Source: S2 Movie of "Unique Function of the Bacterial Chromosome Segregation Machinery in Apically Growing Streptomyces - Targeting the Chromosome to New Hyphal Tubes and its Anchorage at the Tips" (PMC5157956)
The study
The authors label the chromosomal replication origin region (oriC) in living, multigenomic vegetative hyphae, which grow at their tips, and use time-lapse microscopy to ask how chromosomes are distributed during growth and what the segregation proteins ParA and ParB do.

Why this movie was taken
It follows oriC and the replication machinery together in a growing hypha of the control strain (AK122, parA and parB intact). Red is TetR-mCherry bound to a tetO array inserted about 29 kb from oriC, so red foci mark oriC regions. Green is DnaN-EGFP, marking replisomes (active replication machinery). Grey is the DIC transmitted-light image showing the hypha. Single merged panel, 7 frames. The methods give one image every 10 min at 30°C; no clock or scale bar is visible in the frames supplied, so the exact times and scale of this clip are not confirmed.

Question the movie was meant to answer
Where are the oriC and replisome signals in the growing hypha relative to its tip, and do their number and positions change over time?

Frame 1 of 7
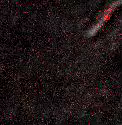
A Streptomyces hypha grows by adding new wall only at its tip, under the direction of polar proteins such as DivIVA, while the older wall behind stays fixed. It elongates without dividing into separate cells, so many copies of a linear chromosome share one compartment and DNA must be carried into each newly built stretch. In other work, ParB binds parS sites clustered near oriC and ParA helps move and anchor these complexes, including toward the tip. Here both proteins are intact. TetR-mCherry reports where oriC regions lie, and DnaN-EGFP, the sliding clamp, gathers into foci where forks are copying DNA. The movie can therefore test whether an origin follows the advancing tip and whether replication sits beside it or trails behind.

At the start, only the end of one hypha lies in the field, with open space ahead of its tip. Its leading origin region forms one distinct TetR-mCherry focus about two to three hyphal widths behind the tip, with weaker, unresolved signal further back that probably includes other origins. The apex itself holds no clear focus. No replisome stands out from the noise, which could mean no active forks here or DnaN-EGFP too faint to detect, so replication state remains open.

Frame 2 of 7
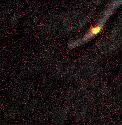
The tip-proximal chromosome is moving up as the hypha elongates, and it now appears to be replicating. New growth carries the apex forward by roughly two hyphal widths, and the leading TetR-mCherry focus advances about three quarters as far, ending more than a width short of where the tip stood before. It therefore trails the apex by slightly more than at the start. Because the older wall stays fixed, growth alone would leave a wall-attached origin behind. The shift therefore suggests transport with the tip, probably through ParA acting on ParB-bound origins, assuming this is the same origin across the gap between frames.

A bright DnaN-EGFP focus now overlaps this origin, showing a replisome at or very near it. Forks that have just started at oriC would give this overlap, so initiation during the interval is likely. A change of focal plane could also have revealed an existing replisome, since TetR-mCherry brightened too, although the origin was already distinct earlier while DnaN-EGFP gave nothing above noise. The weaker origin signal further back is no longer distinct, but that does not show those chromosomes are gone.

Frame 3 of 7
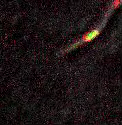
The leading origin region has become two, the main event of this interval, while its replisome stays between and over them. TetR-mCherry now peaks twice, about one hyphal width apart, with a clear dip between; before, it formed a single focus. The front origin lies ahead of the DnaN-EGFP signal and the rear one overlaps it. Because a replisome appeared on this origin beforehand, the pair are probably newly copied sisters separating while forks move away from oriC. Two origins that were previously too close to resolve remain possible.

The tip advances by about two hyphal widths. The replisome, now drawn out along the hypha, moves less than half as far, whereas the front origin nearly keeps pace. This fits one sister being carried tipward, probably by ParA–ParB, while the other lags with the replisome. Faint mixed signal nearer the apex is too weak to call another chromosome.

A separate origin region is now visible well behind, without a clear replisome. If DnaN-EGFP is detectable there, neighbouring chromosomes are replicating asynchronously. It may have come into focus rather than newly formed.

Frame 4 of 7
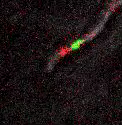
The front origin has now pulled clear of the replisome and is gaining on the tip. The apex grows by about two hyphal widths and the DnaN-EGFP focus advances about as far, but the main TetR-mCherry focus moves farther, shortening its distance to the tip from about four widths to three. Fixed wall cannot carry DNA forward, and an origin that outpaces the tip is hard to explain by towing at constant distance; active ParA–ParB transport is a likely cause. The persistent replisome fits forks still copying DNA away from oriC.

Weaker TetR-mCherry signal overlaps the replisome and trails behind it. The second origin resolved in the previous frame is probably within this signal, left with the replisome while its partner went tipward, but here it is too diffuse to place as a focus. Identity is also uncertain: the replisome now lies where faint mixed signal appeared earlier, so a second complex may have brightened there instead of the first one moving. The more distant origin signal has become diffuse, possibly through defocus.

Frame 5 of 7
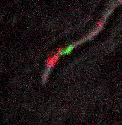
The leading origin is now keeping station behind the growing tip while its replisome falls further behind, and a second origin is again resolved. The apex advances by about one and a half hyphal widths and the main TetR-mCherry focus moves almost equally far, staying just under three widths back. The clear gain on the tip seen in the last interval has therefore not continued, which favours an origin held at a roughly set distance, probably by ParA–ParB linkage to the polar machinery.

The DnaN-EGFP focus moves tipward by less, so its gap from the front origin widens. This fits forks copying DNA increasingly far from oriC, with the replisome drawn along by the chromosome. Its persistence indicates that replication is still under way.

A dimmer TetR-mCherry focus sits about one and a half widths behind the main one, at the tipward edge of the replisome, with a clear dip between them. It is probably the second origin seen earlier, a likely sister, although the diffuse signal in the last frame breaks the track and another chromosome's origin remains possible. A distinct origin far back shows no replisome.

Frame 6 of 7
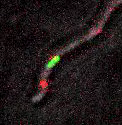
The two origins near the tip are moving apart: the front one stays with the growing apex while the other remains with the replisome. The apex advances by a little over two hyphal widths and curves. The front TetR-mCherry focus moves at least as far and lies between two and three widths back, which strengthens the case for an origin held near the tip, probably through ParA–ParB. The second focus, overlapping the rear of the replisome, moves less than half as far, so about three widths now separate them. If they are sisters, one has been captured toward the tip and the other has not. It could equally be another chromosome's origin, or one that has just begun a new round of replication.

The DnaN-EGFP focus is strong, drawn out along the hypha, and now lies about where the leading origin was one frame ago. Replication is probably still under way, with the chromosome body following its origin into new hypha. It has moved about as far as the tip, yet its gap to the front origin has widened again.

The distant origin signal is broader but about as bright as before and still in the same stretch of older hypha. It has no clear replisome and is not following the tip.

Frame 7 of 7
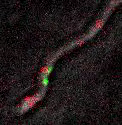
The replisome has resolved into two, while the leading origin region still keeps up with the growing tip. The apex adds a little over two hyphal widths of new hypha. TetR-mCherry advances farther and now sits closer, about one and a half to two widths back, again favouring active tipward positioning, probably by ParA–ParB. Its signal is broad and dim, so defocus or separating sister origins are both possible.

The brighter DnaN-EGFP focus lies about where the leading origin was one frame ago, with a weaker one about a width and a half behind. Their combined signal is only about half that of the single focus before, so part of it may have ended or left focus. The two forks of one chromosome may have separated, as sister replisomes do for part of the time in other bacteria [PMC5293282], or two chromosomes may be replicating. The second TetR-mCherry focus lies beside the rear replisome and has moved tipward with it, now about four widths behind the leading origin. This supports a separate origin there, perhaps a sister or one starting a new round.

Two origin regions further back show no clear replisome. The brighter one stays in the same older stretch, so only the chromosomes near the apex are moving up. Across the movie, replication persists behind a tip-following origin; termination is not seen.

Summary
A Streptomyces hypha extends only at its tip, so chromosomes must be moved into each newly built stretch. Frame times are unconfirmed; at the stated 10 min per image, the movie spans about 60 min.

At 0 min, the leading TetR-mCherry origin lies about three hyphal widths behind the apex, with no detectable replisome. By about 10 min, a DnaN-EGFP focus overlaps it, so initiation in between is likely. By 20 min, the origin signal is resolved as two, about one width apart, with the replisome over the rear one. By 30 min, the front origin has pulled clear of the replisome. From 40 to 60 min, the front origin goes from just under three to under two widths behind the tip, while the second stays near the replisome; the two end about four widths apart. At 60 min, the replisome signal is resolved as two foci.

The tip adds roughly one and a half to two and a half widths per frame. Because lateral wall is fixed, the origin's advance implies transport, probably by ParA acting on ParB-bound DNA and linked to the polar machinery; in other work ParA binds the tip protein Scy [PMC3718342]. Replication persists to the end.

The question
The movie answers this largely. Position is clear: the leading origin follows the growing tip (frames 1–7), while the replisome first overlaps it (frame 2), then lies behind it (frames 4–7). Both move tipward, and their separation grows.

Number changes too. Near the tip, one origin focus (frames 1–2) becomes two (frame 3), diffuse in frame 4 but resolved again in frames 5–7 and ever farther apart. Duplication soon after replisome assembly is the likely reading, though identity between frames is not proven. Distinct replisome foci go from none (frame 1) to one (frames 2–6) to two (frame 7). About four origin regions are visible by frame 7, but the distant ones come and go with focus and hypha entering view.

This movie has no mutant, so it cannot show that ParA or ParB causes the movement. In the study's S3 movie of a parA deletion, the leading DnaN-EGFP focus lies on the tip side of the main origin in frames 4–11, the reverse of the order here, which fits a role for ParA but is also a single hypha.

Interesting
1. Origin regions far behind the tip show no clear replisome (frames 3, 5–7), although the leading chromosome appears to be replicating. In frames 5–7 one stays in the same older stretch while the leading origin moves about five widths. Replication is reported to be asynchronous among chromosomes in a hypha [PMC13121528]; here both replication and transport may be favoured near the tip. Moderately sure, since faint replisomes could be missed. Test: z-stacks of many hyphae, scoring replisomes per origin against distance from the tip.

2. The two origins near the tip behave unequally: one goes with the apex, while the other stays close to the replisome, at its tipward edge in frame 5 and its rear in frames 6–7. One sister may be captured at the tip and the other left with the chromosome body; a new round or another chromosome is also possible. Moderate confidence in two origins, lower in their being sisters. Test: faster imaging, with a second locus labelled far from oriC.

3. The leading origin's distance from the tip varies while the tip advances fairly steadily: it lags to about four widths by frame 3, catches up in frame 4 and ends closest. The link to the tip may be elastic or intermittent, perhaps firmer once sisters have separated. Low to moderate confidence. Test: image every minute with labelled ParA and DivIVA, and compare parA mutants.

